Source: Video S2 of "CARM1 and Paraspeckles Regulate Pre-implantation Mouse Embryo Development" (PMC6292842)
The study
The authors examine paraspeckles, membrane-less nuclear bodies built on the long noncoding RNA Neat1 with proteins such as p54nrb, and the methyltransferase CARM1 in pre-implantation mouse embryos. They deplete single components and follow development in culture.

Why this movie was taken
It belongs to a set of three time-lapses: control, p54nrb-depleted and Neat1-depleted embryos. This one is most likely p54nrb-depleted: zygotes injected with p54nrb siRNA plus Gap43-GFP mRNA as injection marker. The frames carry no label; the treatment is inferred from file order, so control or Neat1 antisense oligonucleotides cannot be excluded. One embryo is shown in a single greyscale transmitted-light panel (DIC according to the paper); no fluorescence is shown. Filming starts at the 2-cell stage on a spinning disc microscope, one time point every 30 min, z step 5 µm. No clock is printed; whether each of the 107 frames is one time point is not stated. Scale bar length is not printed (10 µm in the matching figure; unconfirmed here).

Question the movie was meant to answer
How does an embryo with this treatment develop from the 2-cell stage onward?

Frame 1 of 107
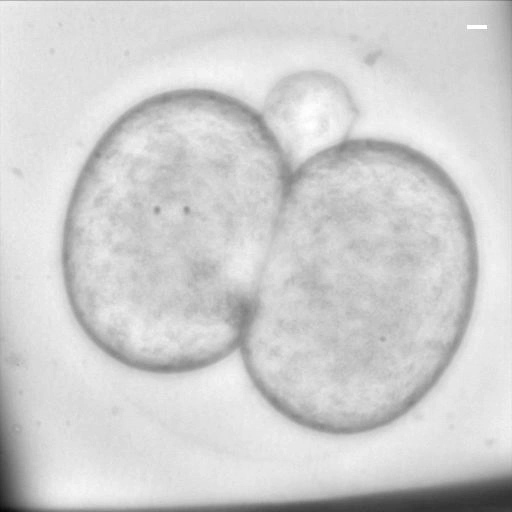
This mouse embryo is at the 2-cell stage: the zygote has cleaved once into two large blastomeres, pressed together along a broad contact. A rounded polar body, left over from meiosis, sits in the cleft between them, and a faint outline around all three is probably the zona pellucida that holds the embryo together. A smaller dark patch lies at the opposite end of the contact.

In normal development, blastomeres cleave without growing and the embryo switches on its own genome, with the major wave at this stage in mouse. At about 8 cells it compacts, then separates outer trophectoderm from inner cell mass and pumps fluid into a blastocyst cavity. CARM1 methylates histone H3, and from other work its uneven activity among 4-cell blastomeres biases fate toward the inner mass. Paraspeckles, built on Neat1 and p54nrb, may support this activity; the experiment asks how far development proceeds when, most likely, p54nrb is depleted.

Both cells look healthy, with smooth, intact outlines, evenly granular cytoplasm and no fragmentation. Neither shows a cleavage furrow, so they are probably in interphase, although no nuclear boundary is clear in this plane. The few small dark dots sit in the same places in the other embryos filmed, so they are specks in the optics and not paraspeckles, which this unlabelled image cannot show. Knockdown itself is not visible here either.

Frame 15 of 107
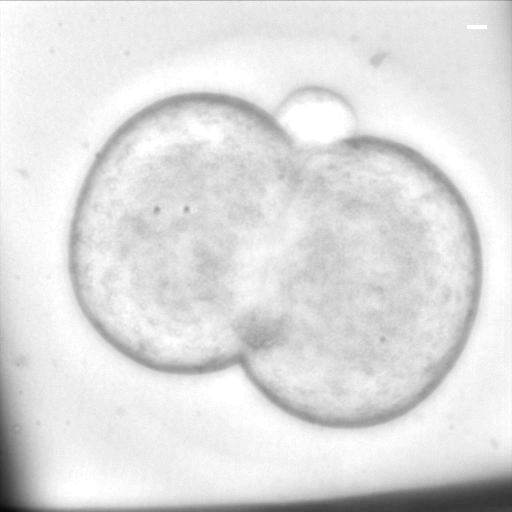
Both blastomeres stay undivided, while the boundary between them changes. The clefts at both ends become shallower, the contact looks longer, and its once sharp membrane line gradually blurs. The cells may be spreading against each other through adhesion, which in mouse embryos depends largely on E-cadherin. However, the polar body also settles lower between them and appears smaller, so the embryo may simply be tilting until the cells overlap in view. One plane cannot separate these; this is not evidence of compaction or cell fusion.

If each frame is one time point, about 7 hours have passed. The mouse 2-cell stage normally lasts close to a day, much of it in G2, so the lack of cleavage is not yet a delay. The intact outlines and granular cytoplasm suggest that any knockdown is not acutely toxic.

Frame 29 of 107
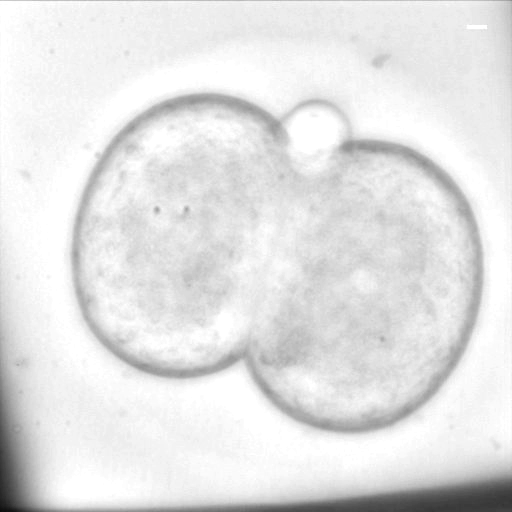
Both blastomeres remain in the 2-cell stage: neither elongates or forms a furrow, and both keep a round, intact cortex and finely granular cytoplasm. If each frame is one time point, about 14 hours have passed. That is long, but still within a normal mouse 2-cell stage, which is dominated by G2, so arrest cannot yet be told from ordinary waiting. The embryo filmed as the probable control had cleaved to 4 cells by frame 23, so this one is already behind it, unless it was younger when filming began.

The polar body settles deeper into the cleft, its lower part now seen overlapping the blastomeres, while their outlines barely shift. This favours small rotations and overlap over active adhesion as the reason the contact looks blurred.

A dark patch near the opposite end of the contact shifts back and forth, then looks fainter within the edge of one blastomere. It could be a cluster of organelles carried by cytoplasmic movement, or an out-of-focus body such as a second polar body; its wandering does not indicate mitosis. The embryo seems alive but is not visibly advancing.

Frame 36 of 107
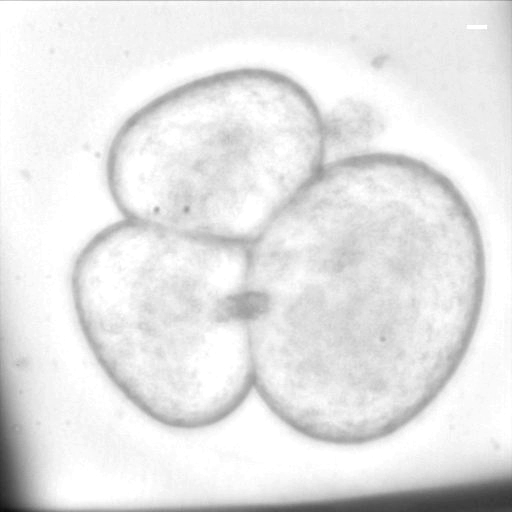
One blastomere has completed the second cleavage, so the embryo is at a 3-cell stage and the 2-cell stage was a long wait rather than an arrest. This cell lengthens along its contact with its sister, then between frames 35 and 36 splits across that long axis. A spindle lying along the contact would fit, since an actomyosin ring usually cuts across the spindle's middle, but neither is resolved here. The two daughters look similar in size and are smaller than their mother, as expected of cleavage without growth. The other blastomere shows no furrow; such asynchrony is normal in mouse embryos, so it says little about the treatment. The probable control cleaved by frame 23, about 6.5 hours earlier in its film, although the two embryos need not have started at the same age.

Before this, the polar body collapses. Through frame 31 it is a clear, smooth, turgid sphere; by frame 32 only a wispy outline remains, and from frame 33 a rough, granular clump lies in its place. It has probably lysed, which polar bodies commonly do and which says nothing about the health of the embryo. In the same half-hour the clefts deepen and the contact sharpens, probably because the embryo rolled or resettled, supporting overlap as the cause of the earlier blur. The dark patch now straddles a border between two cells, making a body outside them, perhaps the second polar body, likelier than an organelle cluster.

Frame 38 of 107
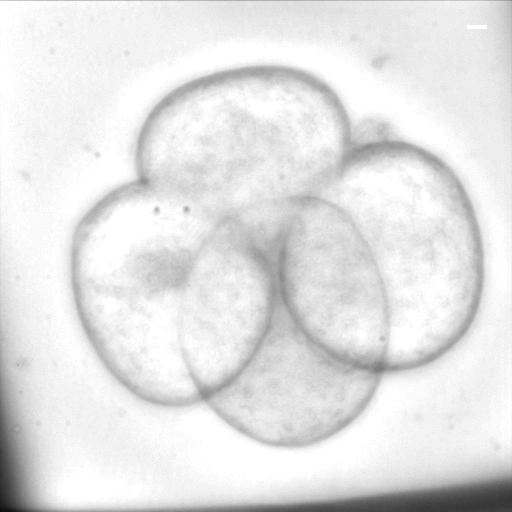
The second blastomere has now cleaved, completing the second round of division and bringing the embryo to the 4-cell stage. It is still one large, rounded cell at frame 37 and two daughters by frame 38, so its furrow closes entirely between frames. The lag behind its sister is one to three frames, about 0.5 to 1.5 hours if each frame is one time point, an ordinary asynchrony.

One new daughter overlaps both neighbours in view, so it lies at a different depth. The second spindle was therefore probably tilted relative to the first, or the daughters slid as they rounded up. The cells now form a roughly tetrahedral packing, common in mouse 4-cell embryos.

All four have smooth outlines and no fragments, so whichever component is depleted, cleavage still works. This is the stage at which CARM1 differences between blastomeres have been reported, but none can be seen here. The dark patch shifts to the three-cell junction, then a blurred one overlies a neighbouring cell; its identity remains uncertain.

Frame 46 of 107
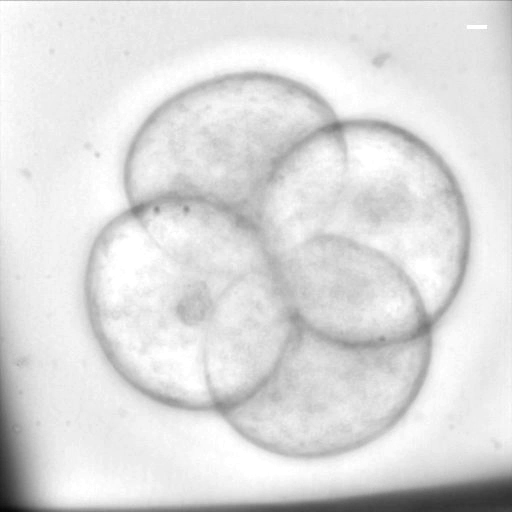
All four blastomeres remain undivided and settle into a closer packing. They become rounder after cleavage, and neighbours overlap more in view. The outer cells shift in the same rotational sense, so rotation of the whole embryo probably contributes along with cells sliding past each other. This is not compaction, since every blastomere keeps its own curved, distinct outline.

The polar body leaves the cleft between two cells and becomes a blurred, rounded patch over one of them. It is probably gliding above or below that cell rather than entering it. The older dark patch likewise drifts across another cell and sharpens into a compact body. This strengthens the reading that it is a second polar body or polar-body fragment, though an organelle cluster inside the cell remains possible.

If each frame is one time point, the 4-cell stage has lasted about four hours, well within its usual half-day. Intact outlines and the absence of fragmentation argue against damage, but not for or against altered fate.

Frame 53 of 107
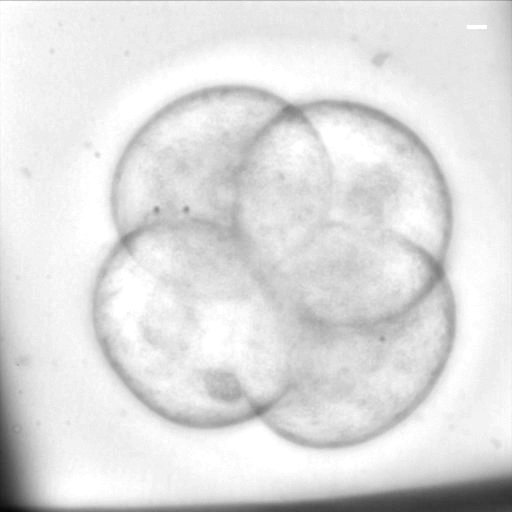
The embryo is still waiting at the 4-cell stage while its blastomeres turn together as a loose cluster. None elongates or furrows. If each frame is one time point, about 7.5 hours have passed since the second cleavage, still within the usual half-day, so there is no sign of delay in this cycle.

All four cells move the same way around the centre, while their overlaps change unequally: the upper pair overlaps more and the lower pair's overlap fades. A tilting embryo, perhaps with some sliding between cells, explains this better than adhesive spreading. Each outer surface remains strongly curved, so compaction has not begun.

The compact body travels across its blastomere to the cleft with the neighbouring cell, much farther than the cell itself moves. This fits a polar body gliding over the surface, though transport inside the cell remains possible. By contrast, the blurred patch in the upper neighbour moves with its cell. Its path from the cleft makes it most likely the collapsed polar body, now resting on that cell and carried along with it.

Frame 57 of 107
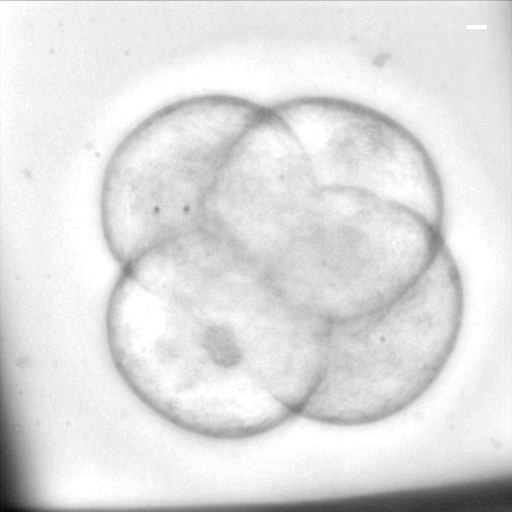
The embryo remains at the 4-cell stage, and its blastomeres keep turning together around the cluster's centre. No cell elongates or furrows. If each frame is one time point, about 9.5 hours have passed since the second cleavage, so the third round is approaching but not yet late.

The two right-hand cells overlap more in view, and so, slightly, does the lower pair. Every outer surface stays strongly curved and each cell keeps its own outline, so these are cells shifting in depth as the cluster tilts, not compaction.

The compact body moves back from the cleft over its blastomere, mostly between frames 54 and 55, and then moves little while that cell keeps turning. This again favours a polar body sliding outside the cell over transport inside it. The blurred patch in the upper neighbour now drifts toward that cell's outer edge, farther than the cell moves, as expected if the collapsed polar body lies on the surface and slides or rolls toward the rim, rather than being a nucleus inside.

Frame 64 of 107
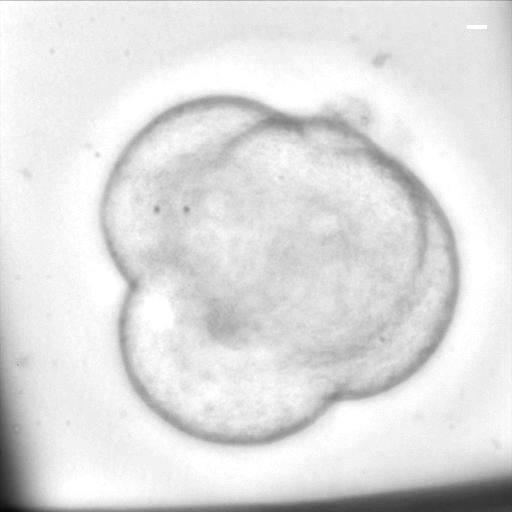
The embryo is still at the 4-cell stage, and the cluster has rolled so far that its cells now lie largely one over another. The two right-hand blastomeres slide steadily into overlap until their outer edges nearly merge, leaving a three-lobed outline. No cell elongates or shows a furrow, so this is not a division. The left and lower clefts persist and those cells still bulge, so I would not call it compaction either.

The blurred patch in the upper neighbour reaches that cell's edge and, from about frame 62, emerges as a granular body outside it. This confirms that the collapsed polar body had lain over the cell, and that it was not a nucleus inside. The other compact body wanders back and forth and blurs, its identity still open.

If each frame is one time point, about 13 hours have passed since the second cleavage. The probable control began its third round after about 13.5 hours at 4 cells, so this embryo's is due but not yet late.

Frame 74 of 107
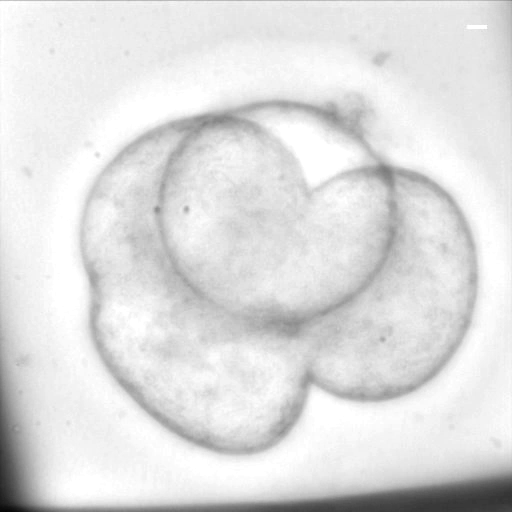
The embryo probably still has four blastomeres: it waits almost unchanged until frame 72, then abruptly rearranges by frame 74. The two right-hand cells, stacked so closely that their edges merged, come apart; one is outlined as a full round cell from frame 73 and by frame 74 lies at another depth across the cleft between its left and right neighbours. The four traceable outlines are about as large as the earlier blastomeres, whereas a third cleavage should leave smaller daughters, although hidden cells cannot be excluded.

The bright gap where two outlines meet is covered by just one cell, so it is not a blastocyst cavity. The cluster may have rolled suddenly, or cells may have rounded toward mitosis and slipped past each other; the lower cell is elongated but has no definite furrow. Loose contacts and strong curvature argue against compaction.

If each frame is one time point, the 4-cell stage has lasted about 18 hours. The probable control left it after about 13.5 hours and the third embryo of the set, probably Neat1-depleted, after about 17.5, so this cycle is slow against the control. One embryo per treatment cannot show that depletion is the cause. The cells remain intact.

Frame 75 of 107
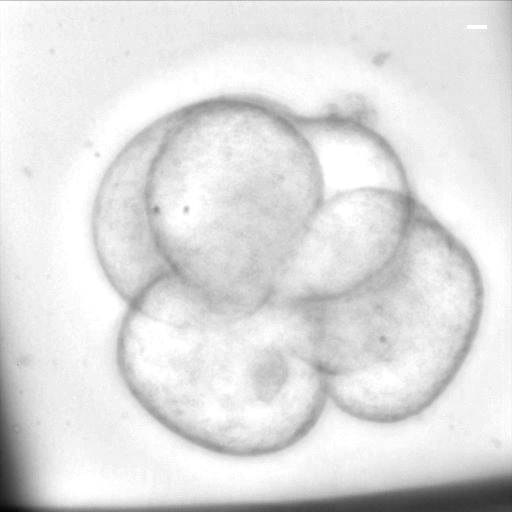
The embryo has begun its third cleavage: the round blastomere lying across the others has divided between frames 74 and 75, giving probably five cells. Where one large outline spanned the upper cleft, two narrower cells now lie side by side with a fresh notch in the outer surface between them, and together they fill roughly their mother's space. This makes mitotic rounding, one option in my last note, the likelier reason that cell became so round and distinct at frame 74, although rolling may have contributed.

The right-hand blastomere becomes longer and flatter on its outer side. It could be preparing to divide or being pushed by the new daughters; no definite furrow shows. The dark compact body now lies over the lower cell, probably a polar body that has shifted again.

If each frame is one time point, this first division comes about 18.5 hours after the 4-cell stage began. So the embryo was slow rather than arrested, whatever the cause.

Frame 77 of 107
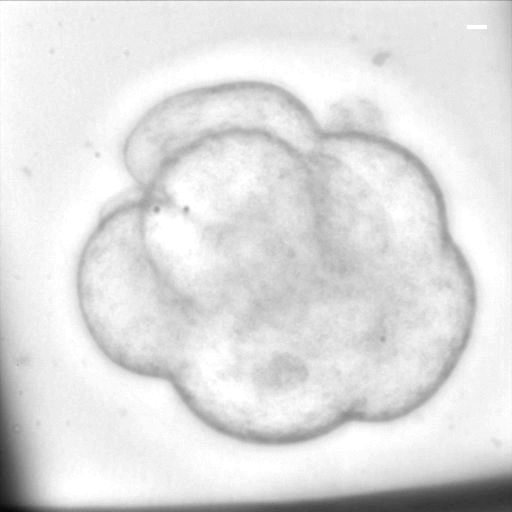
The embryo is continuing its third cleavage, and its blastomeres rearrange quickly as new daughters find room. By frame 76 the right side has reorganised into two lobes with a broad cell overlapping them at another depth. By frame 77 a cleft separates a narrow upper cell from a rounded left cell, where one large cell had curved behind the front blastomere. That cell has probably divided, though rolling could expose a cell previously hidden behind it. The lower cell still shows one broad, unbroken outline and no furrow, so it may not have divided yet. I count at least six cells, but overlap prevents an exact number or lineage.

Such rapid change fits mitotic cells rounding, loosening their contacts and then resettling, after hours with little movement. Borders on the right and lower sides now blur, but the outer surface remains lobed, so this is overlap rather than clear compaction.

The dark body slips into the cleft beside the lower cell at frame 76 and is back over that cell by frame 77, as a polar body outside the cells would. No cell fragments, so the embryo, though slow, still cleaves.

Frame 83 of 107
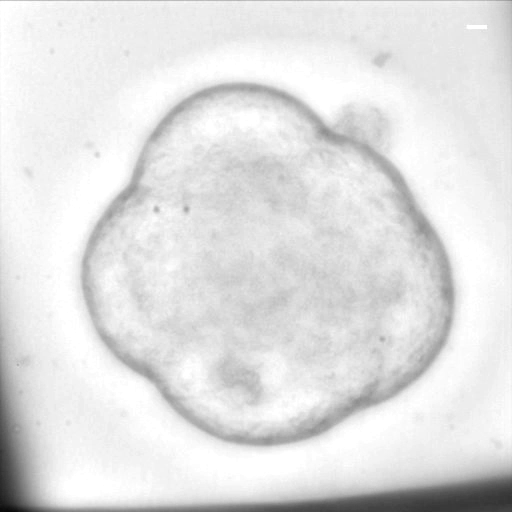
The embryo is probably starting to compact, its blastomeres spreading against one another rather than merely overlapping. The clefts grow shallower at several places around the surface at once, the notch on the right flattens almost away, and the cluster narrows while its height hardly changes. The interior borders also fade, including the strong arc of the front cell. Most of this happens by about frame 80; the outline then smooths more slowly. Rolling may still hide borders, but it explains less well why so many outer angles widen together and stay wide.

In other mouse embryos, E-cadherin holds the contacts while actomyosin tension at the free surfaces draws cells together, a step linked to polarization and later inner-outer sorting. None of these is visible here. Compaction is incomplete, since the upper, left and lower lobes still bulge, and the cells can no longer be counted. The polar body stays outside, at the upper right notch. No cavity has formed.

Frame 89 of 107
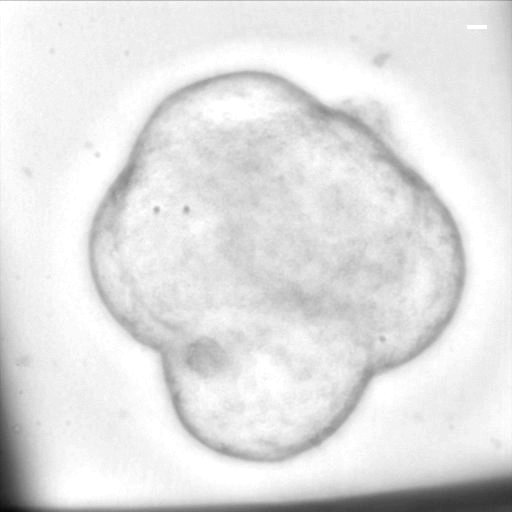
The embryo first keeps compacting, then loosens abruptly at one cell. Through frame 88 its outer clefts go on flattening, mainly on the left and right, as cells spread over one another. By frame 89 the lower cell bulges out with deep clefts on both sides, while the upper left surface stays smooth.

This cell is probably rounding for mitosis: in other mouse embryos, dividing blastomeres round up and bulge out of the compacted embryo (PMC2781390). No furrow or spindle is visible, so local loss of adhesion or a roll remains possible. The bulge is nearly as wide as the blastomeres were at the 4-cell stage, so it is probably a late cell of the third round rather than an early one of the fourth. If each frame is one time point, this comes about 7 hours after the third round began. Fertilized mouse embryos usually pass from 5 to 8 cells in about 1.7 hours (PMC3329427), so that would be marked asynchrony.

The dark body becomes rounder at frame 84 and stays near the left cleft, its identity unresolved. The bright patches inside the upper and lower cells are not convincing blastocyst cavities.

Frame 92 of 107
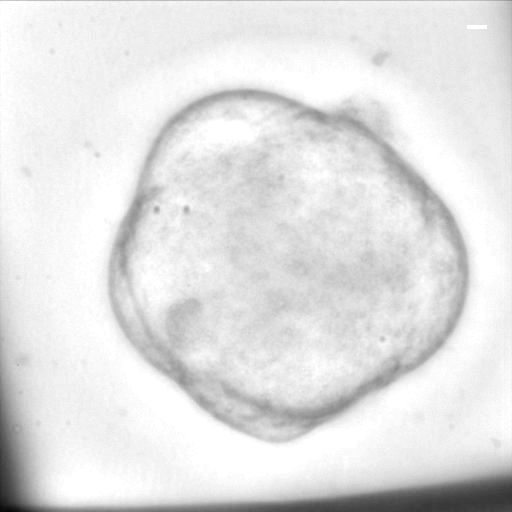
The lower blastomere has probably divided, and the embryo is pulling back into a compact cluster. At frame 90 this cell is still one bulging lobe, but wider and flatter; by frame 91 two outlines replace it, an inner arc and a thin crescent projecting beyond it. Two daughters lying at different depths would fit, which supports mitotic rounding as the reason it loosened at frame 89. If this was the last undivided 4-cell blastomere, the third round ends here, about 8 hours after it began if each frame is one time point. No furrow was caught, so a roll that brought a neighbour over the cell remains possible.

The deep clefts beside it are already shallow by frame 91 and nearly gone by frame 92, while the whole outline shrinks and smooths. In other embryos, cells re-flatten after mitosis as adhesion and cortical tension are restored, so the loosening looks transient rather than a failure of compaction.

A second contour also appears along the left edge, showing more overlap there. The lower bright patch does not persist as a defined space and the upper one does not clearly grow, so there is still no evidence of a blastocyst cavity. The dark body shifts inward in view and blurs, its identity still unresolved.

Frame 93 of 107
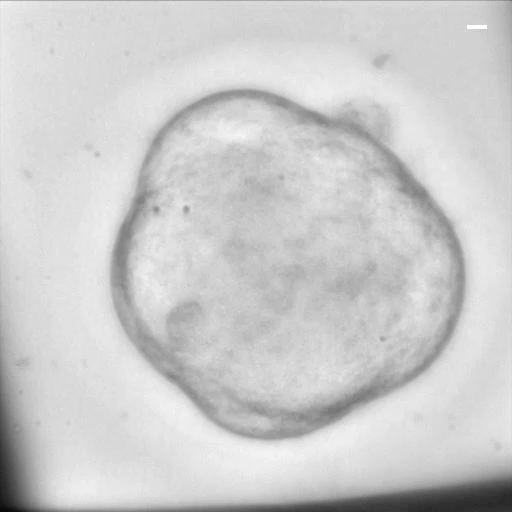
The embryo keeps re-tightening after the probable division of its lower cell, now mostly by smoothing individual contacts rather than shrinking. On the lower right the small angular notch between neighbours opens into a nearly continuous curve, and along the left side the two separate contours draw together into one thicker rim. Cells spreading and flattening over each other would do this, though a slight roll or focus change could also merge the contours.

The thin lower crescent changes from a pointed tip to a broader, rounded lobe, still bounded by an inner arc. This fits a daughter cell settling after division, but its shape does not prove that division occurred. Shallow dips beside the upper and lower lobes show that compaction remains incomplete.

The upper bright patch becomes less distinct as the whole image darkens, so it gives no support for a blastocyst cavity. The dark body stays in place with a clearer rounded edge, and no cell visibly fragments.

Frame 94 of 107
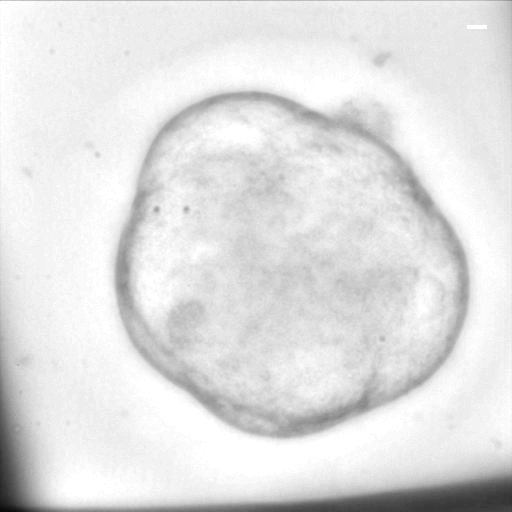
The embryo stays compacted and keeps settling, and one contact between neighbours now comes into view. At the lower right a short, dark border runs inward from the surface, where the previous frame showed only a thickened rim. It starts at a barely indented part of the outline, so it is more likely a flattened cell-cell contact now seen edge-on than a cleavage furrow, which should pinch the surface. A slight roll could expose it, as the whole cluster also shifts a little to the right. The crescent at the bottom thins and its lobe flattens, consistent with a daughter spreading against its neighbours.

Just inside the right edge, a pale oval area gains a faint curved boundary. It could be a nucleus, a vacuole or a small fluid pocket between cells. The whole image brightens, which exaggerates pale areas, so one frame does not establish a blastocyst cavity; persistence and growth would. No cell loosens or fragments.

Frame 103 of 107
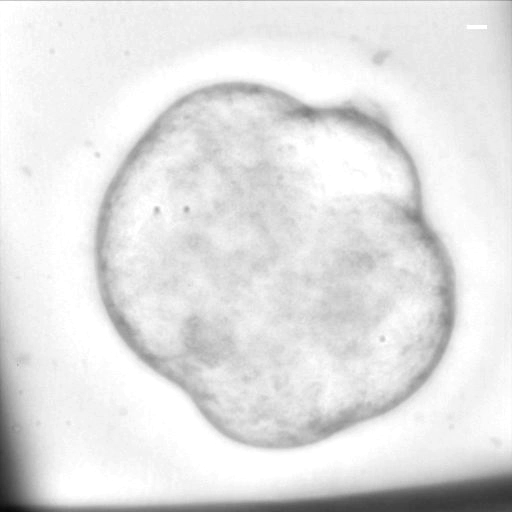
One cell at the upper right is probably bulging out of the compacted embryo, opening a new round of loosening. Through frame 101 the embryo stays compact with shallow lobes, and only a small pale patch near the upper right surface comes up from about frame 99. At frame 102 a curved border appears beneath that surface, and by frame 103 a large clear area fills a lobe there, with a thin outer rim, notches on both sides and granular cells bulging in from below.

A blastocoel forms when outer cells pump ions and draw water inward behind tight junctions, and it would be enclosed by several cells. Here the lobe is set off by its own notches and appears within two frames, like the area at frame 74 that looked just as bright because only one cell covered it. A single rounding cell seen without neighbours above or below it is therefore the likelier reading; a swollen or damaged cell, or an early fluid pocket, cannot be excluded from one plane.

If each frame is one time point, this comes about 14 hours after the third round began, a reasonable time for a first cell to round up for the fourth. The earlier pale oval at the right edge does not develop into a cavity. The notch at the lower left deepens, so compaction remains uneven.

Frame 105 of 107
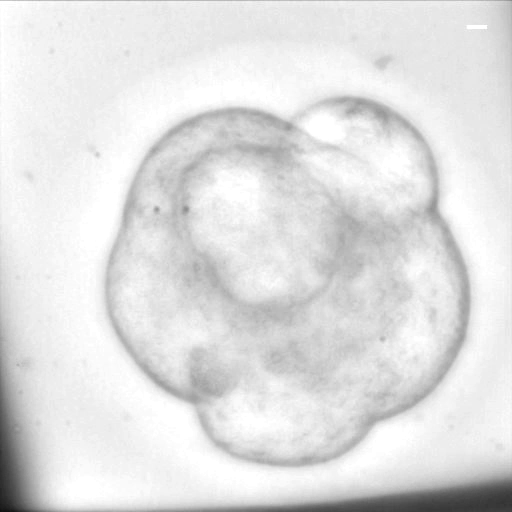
The embryo loosens further, with several blastomeres rounding up and partly separating within two frames, or about an hour if each frame is one time point. At frame 104 inner arcs appear along the upper left, and a neighbour's edge crosses the pale lobe. By frame 105 a full rounded cell outline lies over the others, and the notches around the upper right and lower lobes are deeper.

This is wider than the loosening at frame 89 and comes about 15 hours after the third round began, so mitotic rounding for a fourth round is likely. The newly outlined cell is about 0.7 times as wide as the 4-cell blastomeres, near what one more halving of volume would leave, so it fits an 8-cell-stage blastomere. The probable control, too, loosened from a smooth compacted ball about 13 hours after its third round began, and went on to form a blastocyst, so such loosening need not mean failing adhesion. No furrow is visible here, however, and rolling could contribute.

The upper right lobe now has a granular interior, with only a small bright patch beside its notch, as expected of a bulging cell whose pale area came from lying clear of its neighbours. The new round outline is also granular inside, favouring a cell over a blastocoel.

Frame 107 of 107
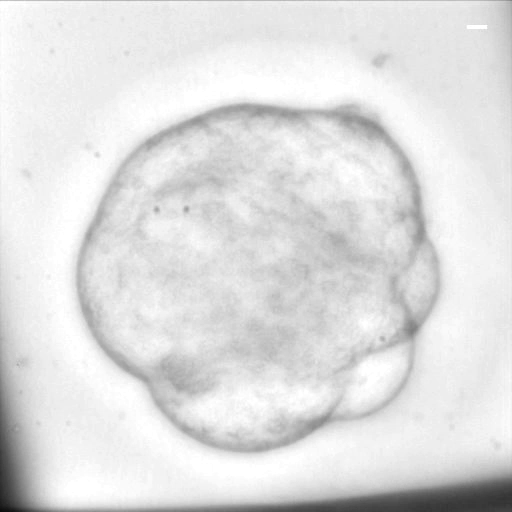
The embryo mostly re-tightens as filming ends, so the loosening was largely transient, which fits rounding for mitosis better than lasting loss of adhesion. The cells first separate further: at frame 106 the right-hand blastomere bulges and its clefts deepen. By frame 107 the full round cell is no longer outlined, and the upper lobes merge beneath a nearly smooth surface.

Two small lobes now project where the right-hand cell bulged, with dark borders meeting between them. They are probably its daughters, partly overlapped by neighbours, but no furrow was caught; a roll, blebbing or partial cell exclusion could look similar. The lower lobe is strikingly clear, yet it lies outside the main cluster and appears in one frame, so it is not convincing as a blastocoel.

The embryo ends as an unevenly compacted morula without an established cavity, about 53 hours in if each frame is one time point. The probable control shows a growing cavity from about frame 103 to the end of an equally long film. This embryo reached its third and fourth rounds about 13 hours later than the control, so the missing cavity could reflect delay alone; only longer filming would tell delay from arrest.

